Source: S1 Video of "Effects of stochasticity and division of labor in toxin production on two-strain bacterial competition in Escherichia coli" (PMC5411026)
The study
The authors spot mixtures of two E. coli strains on solid medium and follow each colony for about 48 h with a zoom stereomicroscope at 37°C. Strain C can make the toxin ColicinE2, which a cell releases by lysing; strain S is sensitive to it. The inducer mitomycin C changes the fraction of C cells making toxin.

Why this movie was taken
It is one of several example recordings of C–S competition. S cells express the red protein mCherry continuously (magenta). C cells carry YFP under the colicin promoter (green), so they show signal only when producing toxin. Strains are mixed at about 1 C to 100 S; a spot starts with about 150 cells in a circle about 450 µm wide. The matching supplementary figure row gives 0.01 µg/ml mitomycin C and three initial C cells. Bright-field and fluorescence are overlaid. Experiments use four zoom levels, so magnification changes with time. The clock is in minutes (0 to 2910); no scale bar.

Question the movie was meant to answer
How do the areas occupied by the two strains change as the mixed spot develops?

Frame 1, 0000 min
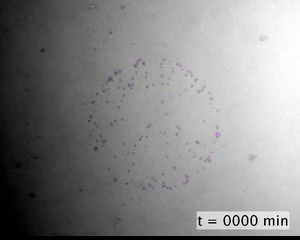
Two *E. coli* strains have just been placed together on a surface where they must share nutrients and space, and one of them can poison the other. From other work, DNA damage, here raised slightly by mitomycin C, triggers the SOS response, which lifts LexA repression of the colicin operon. A C cell that switches on makes ColicinE2, a DNA-cutting enzyme, together with an immunity protein, then dies by lysis to release the toxin. Toxin production therefore costs the individual producer but can benefit its non-producing C relatives, which are immune, while S cells that take up the toxin have their DNA degraded. With C outnumbered about 1 to 100, the outcome may depend on where the few C founders landed and when their descendants switch on.

For now the founders are separate and have not built a colony: small dots, many carrying the S strain's mCherry, lie scattered with bare agar between them. They are denser along the rim, probably because drying carried cells outward, so edge founders begin next to open territory. The larger dots may be clumps or early microcolonies. No YFP is evident, so no toxin production is detectable. Silent C cells would be unmarked, but dots with little mCherry could equally be dim S cells.

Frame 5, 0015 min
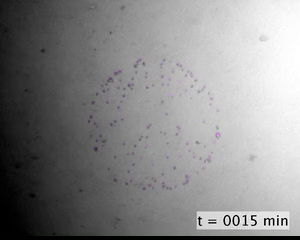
The founders have not measurably grown or moved in these 15 minutes. Each dot, alone or in a small cluster, keeps its place along the rim and in the interior, so the cells appear to be settled on the agar rather than swimming or drifting in a liquid film. Each lineage will therefore probably start where its founder landed, which would make the positions of the few C cells matter.

The lack of visible growth does not show that the cells are idle. Even in rich medium at 37°C, *E. coli* typically needs 20 minutes or more to divide, and freshly spotted cells may first have to adjust to the surface; a single elongation or division would be hard to see at this magnification. mCherry in the S cells is essentially steady, and no YFP has appeared, so there is still no detectable colicin expression and no visible sign of S cells being killed.

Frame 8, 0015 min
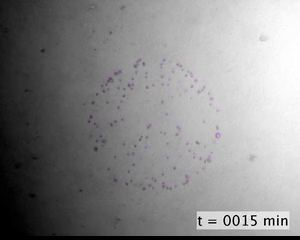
The founders are at the same point in their adjustment to the agar: the clock still reads 15 minutes, so no measurable biological time has passed. Every S-cell dot and small cluster keeps its place and size, mCherry is unchanged, and no YFP marks a C cell making colicin. This stillness is therefore not further evidence for a growth lag or for the absence of toxin production. It shows only that the same settled cells are being seen again, and that very slight differences in their brightness should not be read as changes in gene expression.

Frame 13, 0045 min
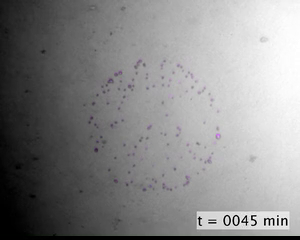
The founders have begun to grow, but slowly: by 45 minutes the footprint of all cells and clusters together is roughly a quarter larger, by about the same amount in both halves of the spot, while marks in the agar outside stay almost the same. No single dot has clearly enlarged by eye, so most cells have probably elongated rather than completed several divisions. Cells doubling every 20 to 30 minutes from the start would have gone through one or two divisions by now, so this is a slow start and not full-speed growth. *E. coli* moved to fresh medium typically rebuilds ribosomes and enzymes before dividing at full rate, and these cells are probably doing the same. A slight sharpening of focus could account for a little of the gain.

The larger mCherry-bright dot on the rim has stayed about the same size. That weakens my earlier suggestion that such dots might be early microcolonies; a clump of settled cells now seems likelier. Neighbours keep their spacing, and the slight common shift includes marks in the agar, so it is not motility. With no YFP and no clear loss of S cells, competition by toxin remains undetectable.

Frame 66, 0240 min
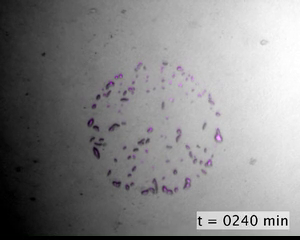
The founders have left their slow start together and then parted ways: both halves of the spot grow at first, but one half begins to stall from about two hours while the other keeps building microcolonies. One interior cell or pair is already lengthening by about 75 minutes and many more follow by 135 minutes. By 240 minutes the founders' combined footprint has roughly doubled in the slowing half, nearly all of that by about 180 minutes, but has nearly quadrupled in the other, where growth is strongest along the rim. The growing shapes are elongated, as expected when rods lengthen and daughters stay end to end. SOS filamentation, in which DNA damage blocks division, could also explain the thinner ones; single cells are not resolved.

Many dots in the slowing half remain compact, though several have brighter mCherry. These S cells may still make protein without dividing, whereas growing cells dilute theirs. Growth that starts and then fades looks more like an acquired arrest than a long lag, and early colicin is one candidate. In the recording of this study where both strains die out, founders likewise grow and then largely arrest by about 180 minutes with no YFP visible, so its absence here does not exclude toxin. Several growing lineages show little mCherry, but they outnumber the roughly three expected C founders, so most are probably dim S cells.

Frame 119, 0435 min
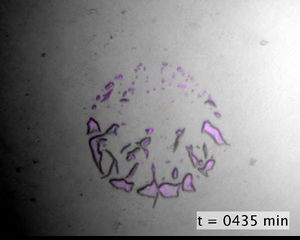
The S cells in one half of the spot are now expanding into flat, mCherry-bearing patches, while the founders in the other half, after their early growth, have almost stopped: their combined footprint rises by less than a tenth since 240 minutes, as the growing half doubles. Growth is best along the well-colonised rim, where neighbouring microcolonies meet and fuse by about 405 minutes, so first competition for space is largely S against S. The arrested half could reflect damaged cells, local surface conditions or colicin from an early C lysis nearby. No YFP is visible, but in the recording of this study where both strains die out the founders halt as similar compact dots without visible YFP, so colicin is a strong candidate though not shown.

Some lineages grow as thin strands. One near the rim roughly doubles in length between 240 and 300 minutes, reaching over 100 µm if the spot is 450 µm wide, and soon afterwards nearly stops. This favours my earlier idea of SOS filamentation, in which SulA blocks division while the cell elongates, although unseparated chains remain possible.

Cells are also being lost: an interior rod fades between 240 and 300 minutes, and the tail of a central strand vanishes between 405 and 435. Lysis is likely, but its cause is not shown.

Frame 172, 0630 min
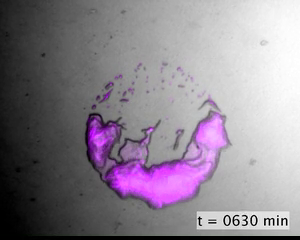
The S cells are now turning flat patches into a thick colony. Rim microcolonies fuse between 435 and 510 minutes, then mCherry-bright inner zones appear well inside their edges by 510-540, merge by about 570 and spread nearly to the margin by 630, when the growing half is one continuous crescent. In other *E. coli* colonies, pressure from growth against agar adhesion makes crowded inner cells buckle upright and stack (PMC12106844). That probably happens here, with stacked cells adding to mCherry per area, so brightness should not be read as higher expression per cell. Dimmer fringes are probably still thin layers.

Central strands fill out into a patch, so my SOS-filament reading cannot cover every strand; some must contain dividing cells or have been overgrown by them.

The opposite half remains almost entirely stalled after its early growth, suggesting arrest or death rather than long lag. One S cell there, brightly labelled at 540 minutes, loses its mCherry by about 585 but keeps its outline, consistent with leakage through a damaged envelope. An early dose of colicin would fit this pattern but is not shown.

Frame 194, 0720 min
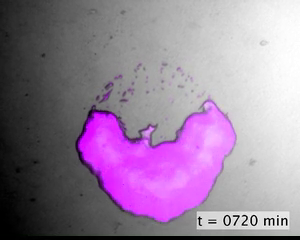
The S cells have finished joining the growing half into one thick colony, and its fronts now advance both onto fresh agar and into the empty middle of the spot. The thin layers between the lobes narrow and gain mCherry from about 660 minutes and are almost gone by 705, so crowded cells are probably still pushing upward while new growth fills the gaps. The outline also smooths, as fast lobes merge and bays close.

Taking the spot as 450 µm wide, the outer front gains roughly 20-45 µm and parts of the inner front about 60 µm. This central agar therefore supports growth, which argues against a broad inhibitory zone there. The crescent's tip on one side, next to the stalled founders, gains much less; residual toxin or local conditions could explain that.

The nearby strand and the strands at the other tip are absorbed, but most stalled founders stay unchanged. No distinct YFP appears; paler areas within the colony could simply be transmitted light, so they do not demonstrate toxin expression.

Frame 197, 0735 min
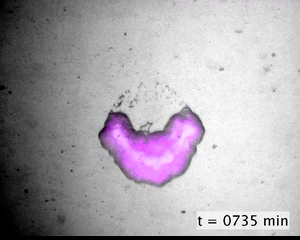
The S colony has probably continued its slow expansion. The microscope zoomed out to about two-thirds of the earlier magnification, so its smaller appearance is neither death nor retreat. Using the stalled founders as a ruler, the colony's width and tips are unchanged within error; at its recent pace, 15 minutes would add only a few micrometres. The clearest gain is in the central bay, where the notch beside the thin tongue has partly filled in, so growth still seems to be closing the colony's concave parts.

The tongue, stalled founders and outer rim now show little or no mCherry, but they keep their outlines and fade together at the zoom change, so detection sensitivity probably fell rather than S cells losing protein. What remains visible lies over the interior, which fits stacked cells there and thinner layers at the margin. The pale arc becomes more conspicuous under brighter transmitted light, and without distinct YFP it is not evidence of toxin production.

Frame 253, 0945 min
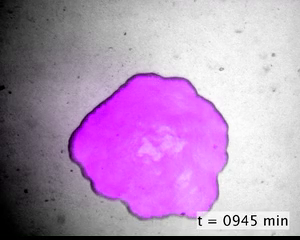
The S colony has closed its central bay and overrun the stalled half of the spot, becoming one mCherry-bearing mass. Taking the spot as about 450 µm wide, the bay front travels roughly 300 µm, against about 130-180 µm for the outer fronts. One side advances almost steadily, near 45 µm per hour, as expected when mainly a rim of well-fed cells drives expansion. The bay fills faster partly because its flanks converge.

The stalled founders never spread before being covered, mostly between 840 and 945 minutes. The front crosses them without visible slowing, so the agar there supports growth. This weakens my suggestion of residual toxin or poor local conditions; arrested or dead founders now seem likelier, though a short-lived toxin remains possible.

mCherry now reaches almost to the edge, suggesting a thicker margin. Lagging notches appear outside, so smoothing was temporary; uneven growth or hidden C lineages could cause them. No distinct YFP shows colicin expression.

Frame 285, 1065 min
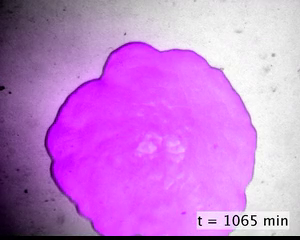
The S cells are expanding the colony from its rim at a nearly constant linear pace. Its width grows by about one third in two hours, and the two opposite flanks gain similar amounts in each interval. If every cell were still doubling and pushing outward, the front would accelerate sharply, so a band of well-fed edge cells probably drives most of the spread. The inner pale patches hardly shift as the edges retreat from them, which fits little sideways flow in the interior. They shrink into two compact areas with fine ripples nearby, perhaps as stacking cells fill thinner places and reshape the surface.

The front does not advance evenly. A formerly straight flank develops a notch by about 1005 minutes as lobes on either side outrun it, while older notches elsewhere fill or become shallower. Slow C lineages could cause such lag, but mCherry reaches the notch's edge and no YFP appears. Local growth differences remain equally plausible, and S still holds essentially all the visible area.

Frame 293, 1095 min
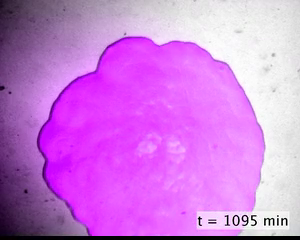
The S cells are still spreading the colony outward from its rim at an almost steady linear pace. The visible width grows by about 7% in 30 minutes, split nearly equally between the two 15-minute steps and between opposite flanks. The central pale patches and small interior marks stay fixed, which again fits growth concentrated in well-fed edge cells, with little sideways flow farther in.

The front keeps its lobed shape. On the flank that developed a notch earlier, the notch advances about as fast as the lobes beside it, and a second indentation sharpens, setting off one lobe. Such lobes are probably descended from small groups of front cells that push straight outward. On the opposite flank, by contrast, a notch nearly fills in because its base moves faster than its shoulders. This recovery argues against a lasting local block there, such as persistent toxin.

mCherry reaches the whole visible margin and no YFP appears, so no colicin-producing sector is detectable. Part of the colony now lies outside the field.

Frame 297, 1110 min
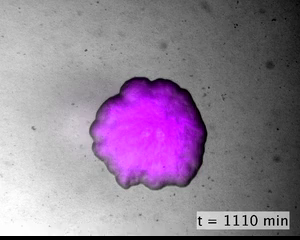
The S colony is probably still spreading at its recent pace, but 15 minutes of growth cannot be measured here because the microscope zoomed out to roughly half the earlier magnification. The smaller colony is not a retreat: the two central pale patches and the notches along the rim keep their arrangement.

The whole colony is now visible as a nearly round mass. Its newly exposed margin is the most lobed, with a deep notch where mCherry-bright cells lie farther from the edge. This side may have grown less evenly, or its founders may have been more widely spaced.

mCherry is now strong over the interior and weak around most of the rim, as thinner edge layers seen at lower sensitivity would give. My claim that mCherry reached the whole margin was too confident, since signal then spilled onto the bare agar. Weakly marked lobes could therefore hide silent C cells, but thin S layers are equally plausible, and no YFP indicates toxin production.

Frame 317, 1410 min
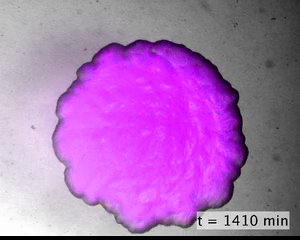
The S cells are still widening the colony at a nearly constant linear pace, so its area almost triples in five hours. Width rises by similar steps each hour and all sides gain comparably: if the spot was 450 µm wide, the front moves at nearly 80 µm per hour, slightly faster than the roughly 70 just before the zoom change. Fed edge cells therefore still seem to drive the spread, with no sign yet that nutrients limit them. In other *E. coli* colonies, such steady advance comes from an outer band of flat-lying cells growing near their maximum rate, whose width is set mechanically as inner cells turn upright (PMC12106844).

The central pale patches stay fixed, and new streaks, many parallel to the nearby rim on one flank, hold their places as the front leaves them behind. They are probably surface ripples or uneven stacking, again implying little interior flow.

Agar crossed by the dim margin later gains strong mCherry, consistent with edge layers thickening. This weakens my suggestion that those lobes hid silent C cells. The deep notch fills by 1230 minutes, while new lobes and notches form elsewhere, so a lasting toxin block or slow C sector there is unlikely. No YFP appears; C cells may be silent, buried or lost.

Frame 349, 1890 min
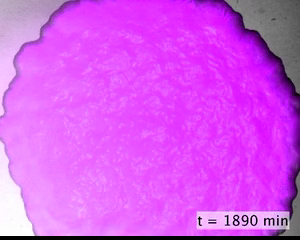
The S cells keep driving the colony outward, but the front is beginning to ease off. Visible width grows by about 45% between 1410 and 1770 minutes, and area has more than doubled by 1890, yet on the flanks that stay in view the hourly advance slips by some 10-15% from its value around 1400 minutes. Edge cells are probably just starting to feel a falling supply of nutrients or accumulating waste, though the change is small. After 1770 most of the leading edge leaves the field, with some lobes keeping pace and others seeming to lag, so slowing there cannot be judged.

The central pale marks stay in place while a fine wrinkled texture spreads outward over older territory. The interior is probably still thickening or buckling, with little sideways flow; these pale marks look like transmitted light on a rough surface rather than YFP.

On one flank a notch is deep at 1650 minutes but shallow by 1710, again arguing against persistent toxin there. mCherry follows close behind the front as the margin thickens. With no distinct YFP, S holds essentially all visible area, although strong mCherry could mask weak or buried colicin expression.

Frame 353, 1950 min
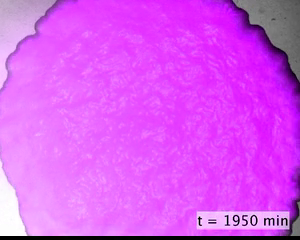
The S cells are still pushing the colony outward, 32 hours on, but somewhat more slowly than at their fastest. Over this hour the visible flanks each gain about 2% of the colony's width; where the edge can still be followed, that is roughly 15-20% less per hour than around 1400 minutes. Edge cells therefore still reach enough nutrients in the agar to keep growing, though supply is probably tightening. Much of the rim lies outside the field, so I cannot tell whether all sides are slowing equally or measure total area.

On both visible shoulders, lobes and the notches between them advance by roughly similar amounts, so the scalloped outline is carried outward. That fits fairly even edge growth and gives no sign of a local toxin block. The interior ripples keep their places, again implying little sideways flow, while strong mCherry moves out behind a thin dim margin, as expected if new edge layers thicken. No distinct YFP appears, so S still holds essentially all visible area.

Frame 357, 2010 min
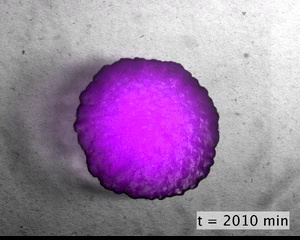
The S colony has probably kept spreading, but this hour's growth cannot be measured because the microscope zoomed out to roughly half the earlier magnification or less; its smaller size is not a retreat.

With the whole rim in view again, the S cells form one nearly round mass, its height and width within a few percent of each other. The spot began with one half growing and the other stalled, so steady edge growth on all sides has largely erased that imbalance. The lobes I thought might be lagging after 1770 minutes left only shallow scallops, arguing against a large blocked or slow sector.

mCherry peaks over the interior and falls toward the rim, as thinner edge layers at lower sensitivity would give. No mCherry-free wedge reaches the edge, as a sizeable C sector might, and no YFP appears even where mCherry is weak enough to mask little. Narrow or buried C lineages remain possible, but S holds essentially all visible territory.

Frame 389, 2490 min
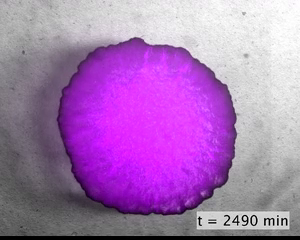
The S colony is still spreading, and its front is now clearly slowing. Colony width grows by about 23% in eight hours, and area by about half, while the hourly gain falls by about a third, from nearly 4% of the 2010-minute width to about 2.5%. All flanks share in this, so edge cells are probably running short of nutrients or accumulating waste across the whole colony, rather than meeting a local toxin block.

mCherry strengthens over the interior and reaches closer to the rim. Edge layers are probably thickening, and slower growth would also dilute the protein less.

Near one stretch of rim, narrow radial mCherry streaks sharpen from about 2250 minutes and keep their angular positions. They could be related S lineages with higher expression, or simply thicker ridges. Close by, a small lobe outruns its neighbours from about 2310 minutes, showing that some edge cells still grow well. No distinct YFP or mCherry-free sector appears, so S still holds essentially all visible territory.

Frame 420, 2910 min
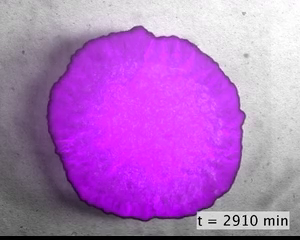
The S colony keeps spreading but slows further, as expected if its edge cells are running short of nutrients or meeting accumulated waste. Its width grows by about 11% in seven hours and its area by about one fifth, while the hourly width gain falls by roughly 40-50%. Slowing is no longer equal all round: one flank advances only about half as far as the opposite one, so local supply or edge structure now probably matters too.

mCherry strengthens across the margin, most clearly by 2730 minutes, fitting thickening layers and less dilution. The radial streaks extend outward but lose contrast as their surroundings brighten, which favours local thickness over lasting expression differences, without proving it. The older leading lobe broadens, and a second small one emerges on another flank.

By 48 hours no distinct YFP or mCherry-free sector has appeared, so S holds essentially all visible territory. The few C founders probably failed to establish or were overgrown, though silent or buried C cells could remain.

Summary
Two *E. coli* strains compete for agar surface. S can win by growing quickly into open space, whereas C must establish itself and sacrifice some cells by lysis to release ColicinE2. Here only S's side of the contest became clearly visible. Founders across the whole spot grew slowly at first, by about a quarter in 45 minutes, and the two halves parted from about 75-120 minutes. One half kept growing; the other roughly doubled, then had nearly stopped by about 240 minutes. By 435 minutes S cells in the growing half had formed patches, which fused and brightened into a crescent by 630 minutes, probably as crowded cells stacked. By 945 minutes S had closed the central bay and covered the arrested founders. The rim, driven mainly by growing edge cells while interior marks stayed in place, then advanced nearly linearly, at about 70-80 µm per hour until about 1400 minutes if the spot was 450 µm wide. It eased slightly by 1890-1950 minutes, then slowed to about 20 µm per hour by 2910, probably through nutrient shortage or waste. Apparent shrinkage at about 735, 1110 and 2010 minutes was zooming out. No distinct YFP appeared.

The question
S ends with essentially all visible territory, and C never gains a detectable area. Frames at 435, 945, 1890 and 2910 minutes show mCherry-bearing S patches becoming one mass that reaches all sides, without a YFP region or an mCherry-free sector. In this study's coexistence and C-wins recordings, C territory becomes plain as an mCherry-free, YFP-bearing sector, so a comparable sector here would have been seen. The movie answers the question partly. S's expansion is clear, but part of the rim is out of view around 1890 minutes, and lacking a scale bar limits absolute areas. C's exact area cannot be measured, because non-producing C cells are unmarked and strong mCherry could hide weak YFP. C probably failed to establish, lysed or was overgrown; its extinction and any toxin killing are unproven.

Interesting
1. Most founders in one half grew, then arrested (by about 240 minutes), yet S later crossed that agar without visible slowing (by 945). An early, short-lived colicin dose is my leading guess: in the extinction recording founders halt in a similar way without visible YFP. Drying or mitomycin C damage remain possible. The arrest is clear; its cause is not. Compare S-only spots with and without mitomycin C, colicin-resistant S cells, and a viability dye.

2. Some lineages grew as thin strands, one probably over 100 µm long (300-435 minutes). They could be SOS filaments or unseparated chains, and at least some areas of strands later filled in. Similar long strands appear among the arrested founders of the extinction recording, which weakly favours DNA damage. Confidence is moderate for the shape, low for mechanism. High-resolution membrane staining, an SOS reporter and a *sulA* deletion would distinguish them.

3. Radial mCherry streaks and small leading lobes arose late near the rim (about 2250-2910 minutes). They could be thickness ridges, which I favour weakly, or lineages with heritable differences in growth or expression. Measure thickness by confocal imaging, then regrow and sequence cells sampled from lobes and neighbouring rim.

